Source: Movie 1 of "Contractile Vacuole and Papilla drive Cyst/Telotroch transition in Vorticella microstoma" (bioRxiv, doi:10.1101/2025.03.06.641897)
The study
The authors place cysts from 10-14-day-old cultures of V. microstoma (ATCC 30897, grown with Enterobacter aerogenes) in water. This hypo-osmotic shock is used to induce excystment, the change from the walled cyst to the free-swimming stage, the telotroch. They film single cysts and, in separate experiments, test a drug that inhibits vacuolar proton pumps.

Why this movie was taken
It is part of the basic description of what happens inside one cyst; no drug treatment is mentioned for it. Single panel, grey-scale transmitted light, 40x objective, no fluorescent marker. A resting cyst is round, about 29 µm across, enclosed in a wall with a papilla at one pole; the contractile vacuole is the cell's fluid-expelling organelle. The caption gives one image every 500 ms (the text gives other intervals for the movies in general). The time since the shock was not determined. The printed number appears to be a frame count, not a clock; many frames in the file are repeats. Scale bar 20 µm.

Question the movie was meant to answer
Which structures appear or change in the cyst and its wall after transfer to water, where, and when relative to one another?

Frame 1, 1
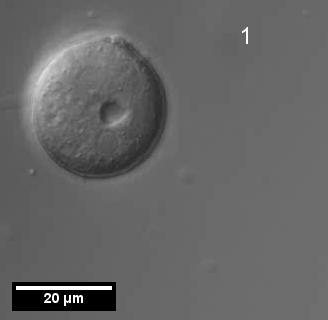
The cyst is a dormant *Vorticella* cell sealed in a protective wall with a papilla at one pole, and after transfer to water it has to manage osmotic water entry before it can become a swimming telotroch. In freshwater ciliates generally, the contractile vacuole handles this load: proton pumps on its associated membranes are thought to energise ion transport, water follows into the vacuole (diastole), and the fluid is then discharged (systole). The movie asks how that system, other compartments and the wall change relative to one another as the cyst responds.

At this moment the cyst is still closed and close to resting size, about 28–29 µm across. The cell fills its wall almost completely, leaving only a narrow rim between cell surface and outer boundary, and the wall comes to a low point at what is probably the papilla. Near the centre lies a vacuole 5–6 µm wide; its relief shading is opposite to that of the whole cell, as expected for watery fluid within denser cytoplasm. It is probably the contractile vacuole, partly or fully filled, but only a fill-and-empty cycle would prove it. Beside it, farther from the papilla, is a fainter round body of 4–5 µm, perhaps another vacuole or part of the nucleus. The cytoplasm is granular, and I see no break in the wall.

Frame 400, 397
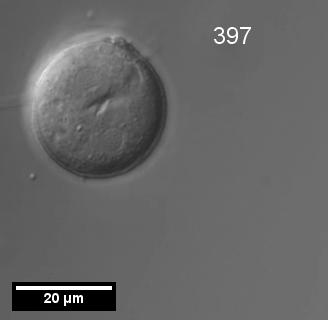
The central vacuole is the contractile vacuole, and it is cycling regularly: it has filled and emptied five times, about once every 45 s at the stated interval, and each full vacuole is a smooth sphere of 5–5.5 µm. This settles the earlier doubt about its identity and shows that the encysted cell is already pumping water. Filling is slow, while emptying takes about 3–6 s. Proton-driven ion uptake probably draws the water in, but the movie cannot show that step.

The route out is partly visible. At each discharge a slanted cleft opens beside the vacuole, beginning while the vacuole is still nearly full, and a channel then extends from it to a fine curved line just under the cell surface on the papilla side. Channel and line fade again within roughly 10 s. In related peritrichs the vacuole lies against the infundibulum, the tube leading in from the mouth (PMC10449748), so cleft and channel are probably this oral canal, with the vestibule or cytopharynx at its inner end, briefly inflated by expelled fluid.

The faint round body does not cycle with the vacuole. The cyst keeps its diameter and the wall stays closed, so expelled fluid is not visibly distending it yet.

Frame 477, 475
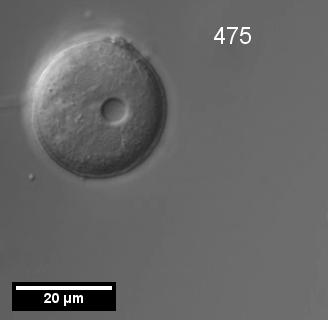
The contractile vacuole completes another filling phase, so the encysted cell keeps collecting water for expulsion. Filling starts as small, irregular pockets beside the cleft; these become one angular cavity that enlarges steadily and only late rounds into a smooth sphere of 5–6 µm. A slack membrane, or small vesicles fusing into it, could give the early angular shape, and the final rounding suggests that incoming fluid has drawn the membrane taut. Probably ion uptake driven by proton pumps pulls this water in, but the movie shows only the volume change.

The cleft was most open when the vacuole was empty and is now barely visible. That fits a vestibule that receives the discharge and then drains or closes, although a focus shift may contribute, since the faint round body has also blurred.

A full vacuole holds only about 1% of the cyst's volume, so one cycle should hardly alter its size. The diameter is indeed unchanged, and the wall remains closed.

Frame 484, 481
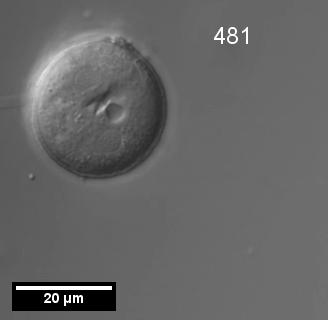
The contractile vacuole has entered systole and is discharging, apparently into the cleft beside it. Within six counts, about 3 s at the stated interval, the taut sphere shrinks from roughly 5.5 to just under 4 µm, losing well over half its volume, and becomes angular, with its flattened side against the cleft. The cleft, barely visible when the vacuole was full, is now wide open and about 6 µm long, and the channel from it toward the papilla side is only beginning to show. This reciprocal change strengthens the case that the cleft is the vestibule, inflated by expelled fluid before the fluid moves on outward, although the connecting pore is not resolved. The faint round body is also clearer, so a small focus shift may exaggerate the opening.

The angular outline now appears during emptying too, which favours a slack, partly filled membrane over vesicle fusion as its cause. Whether active contraction or cytoplasmic pressure drives the discharge cannot be told here.

The wall stays closed and the cyst's diameter is unchanged, as expected if fluid merely moves from vacuole to vestibule.

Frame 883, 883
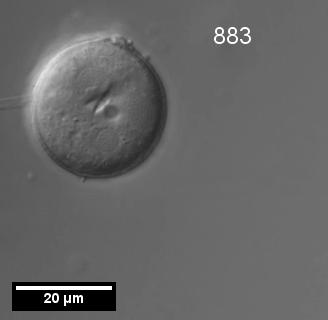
The contractile vacuole has changed its rhythm and now cycles two to three times faster. Six further discharges are complete and a seventh is in progress. After emptying at about 577 the vacuole stayed empty for some 35 s, the first clear pause; it then refilled, and from about 751 it has emptied every 12–21 s instead of every 45 s, at a full width nearly as large as before. The cell therefore expels water at least twice as fast as at the start, probably because more water enters or more pumping membrane is at work; the movie cannot say which.

Only a round remnant about 3 µm wide is left now, roughly a sixth of the full volume, pressed against a wide-open cleft. The cleft opens at each discharge and was narrow through most of the long empty pause, so its opening follows fluid release rather than vacuole absence, strengthening its identity as the vestibule. The channel to the papilla side again appeared when the vacuole emptied.

A filling vacuole also showed an angular, ridged interior, as if pockets were joining, so my preference for a slack membrane over vesicle fusion was too strong; both may contribute.

The faint round body persists without cycling. The wall stays closed and the cyst's diameter constant, so faster pumping has not yet visibly led to excystment.

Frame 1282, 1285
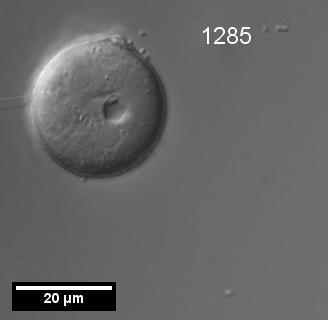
The contractile vacuole keeps up its fast rhythm: it has discharged ten more times, every 12–24 s at the stated interval, always beside a cleft that opens as it empties. It last emptied at about 1249 and has already refilled to about 5 µm, in under 20 s.

The vacuole is now in late filling: its outline is still angular, and a small round body about 2 µm wide sits on its cleft-facing edge. Similar small profiles marked this edge in earlier cycles, which favours vesicles fusing into the vacuole, though a membrane fold or the discharge site could look alike. A thin line of cleft persists during these fillings, so the canal narrows rather than always disappearing.

A new, thin line lies beneath the papilla, visible from about 1100 onward. It is probably the first trace of the oral cavity forming at the outer end of the discharge channel, although a slight refocus at about 1060 may have helped reveal it.

The faint round body keeps its size and looks finely granular, more like a section through the macronucleus than a watery vacuole. The wall remains closed and the cyst stays about 28 µm wide, so excystment has not visibly begun.

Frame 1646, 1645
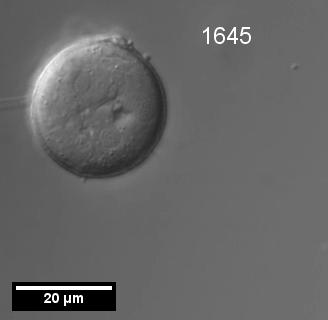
The contractile vacuole has slowed a little and has just paused. It discharged seven times, every 21–27 s at the stated interval and at constant full size, against 12–24 s before. After emptying at about 1597 it stayed empty for nearly 20 s, the longest rest since the fast rhythm began, and it is now starting to fill again as a pocket about 3 µm wide beside a thin cleft. Water entry may be easing or the outlet may be changing; the vacuole alone cannot tell us which.

The small profile on the vacuole's cleft-facing edge recurs at the same site through filling and sometimes beside the emptied vacuole, so I was too quick to favour fusing vesicles; a fixed discharge site or membrane fold now fits better.

The line beneath the papilla has sharpened into a narrow slit about 8 µm long, and at each discharge the channel from the cleft opens toward it. The cell is therefore probably building its oral cavity there while still enclosed, possibly helped by fluid delivered through the canal.

The granular, probable macronuclear profiles persist. The wall stays closed and the diameter about 28 µm: pumping and internal remodelling still precede any visible excystment.

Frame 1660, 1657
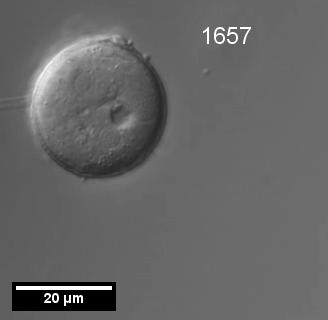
The contractile vacuole is filling again after its pause. The roughly 3 µm irregular pocket becomes a rounder, still angular cavity of about 4 µm within 12 counts, about 6 s at the stated interval. If the two widths are comparable, its volume rose two- to threefold, an ordinary pace for this vacuole, so the preceding rest was a delay in starting rather than weak filling. The small profile reappears at the same cleft-facing site beside a thin cleft, again fitting a fixed discharge site or membrane fold.

Around 1651 a swimming ciliate about 20 µm wide pressed up to the cyst on the flank away from the papilla and was gone by 1657. Its fine cross-striations resemble the pellicle of *Vorticella* and its bright end could be a ciliary band, so it may be a telotroch, but it cannot have come from this still-occupied cyst. It left no mark: the outline of the wall there is the same before and after the contact. Filling continued through the encounter, and the wall stayed closed at unchanged diameter.

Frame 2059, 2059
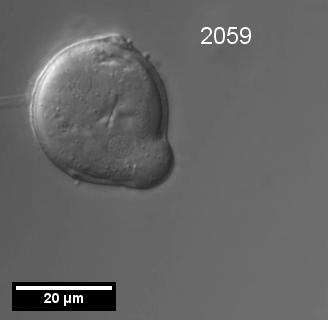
The cyst has begun to open: its wall gives way at one restricted site and the cell bulges out through it. The outline there starts to move at about 1705, is slightly angular by 1795, cornered by 1861 and a blunt projection at 1927; it advances fastest around 1950–1990 and by 2059 is a lobe of granular cytoplasm about 8 µm wide with a sharp notch on one side. The double wall contour fades over the lobe, so the wall has probably ruptured or thinned, though a thin layer may still cover it. Elsewhere the gap between cell and wall widens, as expected if cell mass shifts into the lobe.

The vacuole filled for about 50 s to roughly 6.5 µm, its largest yet, then discharged six times, every 27–33 s at the stated interval. Yielding began during that long filling, some 20 s before its discharge, and the lobe advances through filling and emptying without a jump at discharge. No single discharge therefore started it, but accumulated expelled fluid or cell swelling could drive it.

The exit lies on the flank where the ciliate had touched about 25 s earlier, perhaps by chance, and far from the papilla. Beneath the papilla the slit opens meanwhile into a ridged cavity, with the channel from the cleft leading toward it at each discharge. The oral cavity thus matures at one pole while the wall fails well away from it.

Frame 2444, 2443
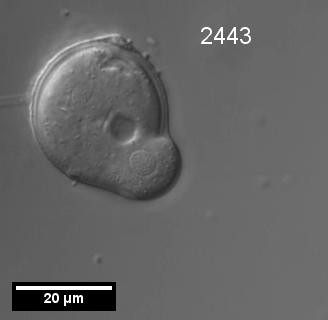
The cell is still squeezing out of its opened wall, but much more slowly. Over about 190 s at the stated interval the lobe broadens and its tip advances only about 2 µm. The rigid rim probably restrains the cell, as the sharp notch suggests. The cell-wall gap widens on the far side, fitting cytoplasm flowing outward, while the double contour beside the lobe's other flank disappears, so the opening may be spreading. A thin outer layer could still cover the lobe.

The oral cavity beneath the papilla is now a curved, bright-edged chamber with a coarse, ridged texture that changes from frame to frame. Cilia forming inside it would look like this, but its stronger contrast alone could exaggerate the flicker. It shifts and opens when the channel from the vacuole's cleft fills at discharge.

The contractile vacuole discharges four times, at intervals lengthening from about 40 to 54 s, and fills to 6–6.5 µm, larger than in most earlier cycles. It last emptied at about 2395 and is refilling, about 5 µm and angular. Pumping thus continues during emergence, in fewer, larger strokes, while the lobe advances without obvious steps tied to them.

The granular round body moves about 6 µm, into the base of the lobe, and sharpens; a second, fainter profile lies deep in the cell. *Vorticella* has a long, curved macronucleus, so these are probably two cuts through its arms.

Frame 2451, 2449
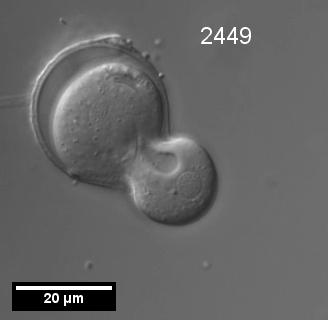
The cell suddenly surges out through the opening. Its exposed part swells from a low lobe to a sphere about 17–19 µm wide, with the tip advancing about 8 µm, all within about 3 s at the stated interval after minutes of creeping. A restraint has probably failed, perhaps the suspected thin layer over the lobe, though no torn edge is visible.

A neck about 9 µm wide now separates the two halves. Notches on both flanks show that the opening still grips the cell, weakening my suggestion that it was spreading.

The contractile vacuole and the nearer macronuclear profile move about 11 µm outward with the cytoplasm. The vacuole is now hook-shaped against the notch, so squeezing or discharge could explain its outline. The ridged oral cavity stays in the rear half, so the cell leaves with its oral end last.

The rear of the cell pulls several micrometres off the wall, including beneath the papilla, and the wall keeps its size. Fluid must therefore fill the gap, but the frames cannot show whether its pressure pushes the cell or it simply follows.

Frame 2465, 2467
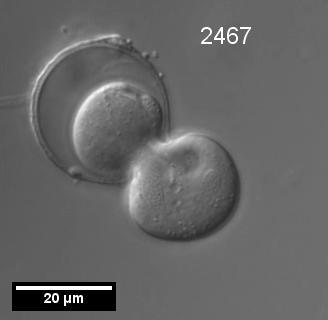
The cell keeps flowing out through the narrow opening, and most of it is now outside. Over about 9 s at the stated interval, the emerged part grows from roughly 18 to 22–23 µm while the enclosed part shrinks to about 19 µm. Treated as spheres, their summed volume hardly changes, so cytoplasm is moving across rather than the cell swelling. After the surge, the tip slows from about 2 to 1 µm per 3 s.

The second macronuclear profile crosses the enclosed half to the neck and probably passes through it, supporting a long nucleus threaded outward. The contractile vacuole rounds up again before blurring, so squeezing explains its hook shape better than discharge. The oral cavity still trails along the rear of the enclosed half.

As the cell withdraws, a faint curved sheet stays behind inside the wall, beneath the papilla and shaped like the pole of the cell that lay there. It is probably a thin inner layer still attached to the papilla.

The wall keeps its size, so about 3,000 µm³ of fluid must enter behind the cell, over 25 full vacuoles' worth. Pumping cannot supply that in 9 s; water probably enters through the wall or past the neck. Whether it pushes the cell or follows it remains open.

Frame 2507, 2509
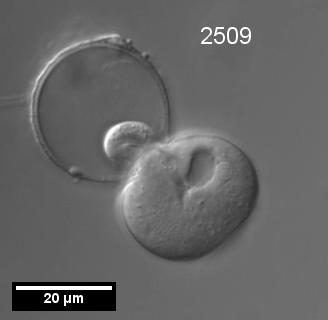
The cell has almost finished leaving its wall, and cytoplasm crosses the narrow opening at a steady rate. Over about 21 s at the stated interval, the enclosed part shrinks from about 18 to 10 µm, still smooth and rounded until the last few seconds, when it flattens and folds. Treated as a sphere, it loses roughly 400–500 µm³ every 3 s, so flow has not stalled. Cortical tension may help: once the inner part is smaller, tension would squeeze it harder than the outer part. Pressure behind the cell remains possible.

The ridged, granular band along the rear edge is the oral cavity, which keeps its place at the papilla-facing end and fills more of the tail as the tail shrinks. The cell therefore leaves its oral end until last, and the fold that appears at the end is probably this cavity bending as it nears the neck.

The contractile vacuole and the cleft of the vestibule now lie outside the wall. The vacuole enlarges to about 6 by 8 µm without visibly emptying, its edge flattening beside the cleft. Its discharge therefore does not drive this step, and with the oral cavity still inside, canal and cavity are stretched through the neck. The emptied wall stays round and full-sized, so it is stiff enough to hold its shape without the cell.

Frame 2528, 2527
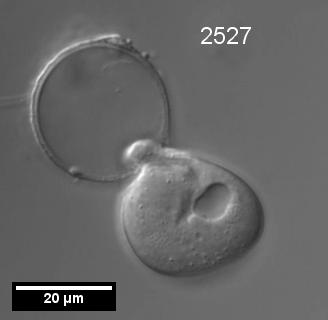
The cell is pulling the last of its tail through the opening, and the earlier steady flow has slowed. Over about 9 s at the stated interval, the enclosed remnant shrinks from about 10 to 7 µm wide. Treated as a sphere, it loses only 100–200 µm³ every 3 s, well below the earlier rate. What remains inside is largely the oral cavity, whose folded walls run through the neck into the emerged body; this stiffer, ridged cortex probably resists the squeeze. My cortical-tension idea alone would predict faster flow as the tail shrinks, unless such resistance grows.

In the last 3 s, the front edge jumps about 2 µm and the body becomes pear-shaped, tapering to the gripped tail. The contractile vacuole moves farther, about 5 µm, and its long axis tilts, so the cell probably rolls or shears internally as its shoulder slips free of the rim. Ciliary thrust could contribute, but no cilia are resolved.

The vacuole stays large beside the open cleft, with its small profile still at the cleft-facing corner, so final withdrawal again proceeds without discharge. The wall remains round.

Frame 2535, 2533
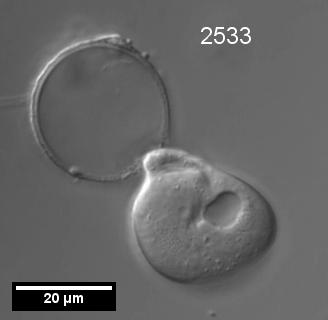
The cell has just pulled its tail through the opening, so excystment is essentially complete, although the tail still lies against the rim and may be attached there. The 7 µm remnant leaves the wall within this roughly 3 s interval. The release is abrupt after the slow withdrawal, as expected once the widest part of the tail clears the rim.

The front edge and contractile vacuole both advance about 2.5–3 µm, and the vacuole keeps its tilt, so the body now moves forward as a unit rather than rolling. The tail becomes a curved lip bounding a groove with a transverse ridge: this is the oral cavity, formed beneath the papilla and now released last, still creased by the squeeze but already facing the outside.

The exposed wall edge beside the tail is frayed, favouring a local rupture or softening over a clean lid. The empty wall stays round, with the faint curved sheet still beneath its papilla, and the vacuole remains large without discharging.

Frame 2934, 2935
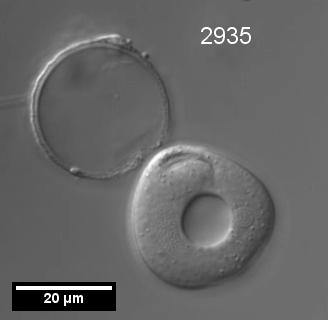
The contractile vacuole now stores water instead of cycling. Its cleft and small cleft-facing profile vanish from view by about 2599, when it rounds to about 8.5 µm, and it then grows to nearly 11 µm by 2935. That doubles its volume over about 170 s at the stated interval, to roughly six to eight times a typical full vacuole in the closed cyst. The gain, near 2 µm³ per second, is close to what the last cycles before the surge were expelling, about 130 µm³ every 40–54 s, so water is still collected at a similar rate and it is discharge that fails. No emptying is seen after 2395, well over four minutes. The outlet may have been strained or shifted during exit; membrane added to the vacuole must accommodate the growth.

The tail lip rounds into the body by 2599, so elastic or cortical recovery is quick, and a narrow gap now separates it from the frayed rim. The curved oral cavity persists and sharpens at the end of the cell facing the empty wall, but no canal is visible between it and the vacuole. The cell stays put without resolved cilia, not yet a swimming telotroch, and the empty wall remains round.

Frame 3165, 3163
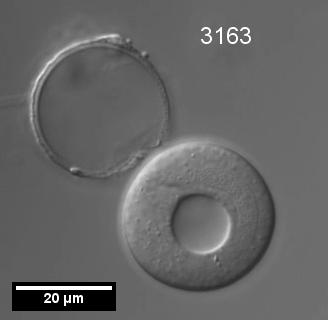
The freed cell keeps storing water and rounds from a blunt triangle into a disc about 32 µm wide, still without swimming or resolved cilia. The contractile vacuole grows from about 10.7 to 12.5 µm, roughly a 60% gain in volume in 114 s at the stated interval, with most of the growth before 3049. Slower late growth could mean weaker filling or rising membrane tension. No discharge is seen.

The cell's projected area also increases by about a seventh, more than the vacuole's own widening. Net water gain probably swells the cytoplasm too, now that no wall confines it, although rolling or flattening could contribute.

From about 2960 a narrow canal extends from the oral cavity to the vacuole, which is drawn into a slight corner where they meet. The outlet path therefore still exists, and I was probably wrong to suggest that it had shifted; discharge may simply be blocked or delayed at the pore. The oral cavity then shrinks from view after about 3050, leaving a faint line toward the vacuole. The macronuclear profiles also shift, so rotation could explain much of that fading. The empty wall stays round.

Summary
The encysted *Vorticella* cell expels osmotic water with its contractile vacuole and builds an oral cavity before leaving its wall. Times assume 0.5 s per count. The vacuole discharges 40 times between 1 and 2395: every 45 s at first, every 12–24 s from about 751, then in slower strokes of 40–54 s before release. Each discharge opens a cleft, probably the vestibule or cytopharynx, and a channel toward the papilla side. A thin line beneath the papilla (from about 1100) sharpens into a slit and by 2059 is a ridged cavity. The closed cyst stays about 28 µm wide for 14 min. From about 1705 the wall yields well away from the papilla and the cell creeps outward. At 2443–2449 (about 20 min) it surges, then flows through an opening about 9 µm wide, oral end last, and is free by 2533, some 45 s later. The stiff wall stays round, so water must replace the cell; a faint sheet remains under its papilla. Outside, the cell rounds to about 32 µm while its vacuole swells to 12.5 µm by 3163 without visible discharge. It does not swim, so the telotroch stage is not seen.

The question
The movie answers much of it. The order is clear: cycling vacuole, cleft and transient channel first (1–481), faster pumping (from 751), a thin sheet beneath the papilla (about 1100–1645), local wall yielding (from 1705) while the sheet opens into the oral cavity, then surge and exit (2443–2533), and last vacuole enlargement (2599–3163). Two poles emerge: oral structures at the papilla, the exit well away from it. In the authors' two other cyst films the exit likewise lies far from the oral slit. Yielding began while the vacuole was filling, about 20 s before it emptied, and the lobe shows no jump at discharges, so no single discharge opened the wall, though accumulated fluid could have. Proton pumping is not tested here. No pre-transfer baseline, unknown time since the shock, one focal plane with small refocusing, and one cyst prevent attribution to water transfer or proof of cause.

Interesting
First, the discharge channel runs from the vacuole toward the place where the oral cavity forms, and pumping quickens before the sheet appears. Expelled fluid may help open that cavity, or it may only mark a canal that develops anyway. The coincidence is clear, the cause is not. Blocking discharge without stopping filling would test it.

Second, the vacuole stops cycling after exit and reaches about ten times its usual full volume, although it fills no faster than before. In *Colpoda* a non-pulsating vacuole replaces the contractile vacuole and ruptures the cyst wall (PMC4070682); here pulsing continues through wall yielding and the great enlargement follows release, so it cannot have opened the wall. Blocked discharge, or osmotic failure in a cell that will not survive, are both possible. Longer filming with viability tests and graded osmolarity would separate these.

Third, creeping gives way to a surge within about 3 s, then flow through a narrow neck. A thin restraining layer may fail, with pressure or cortical tension driving exit. A passing ciliate touched the exit flank about 25 s before yielding, which may be chance. Wall-layer labelling, faster filming, actomyosin inhibitors and osmolyte added mid-exit could distinguish these.

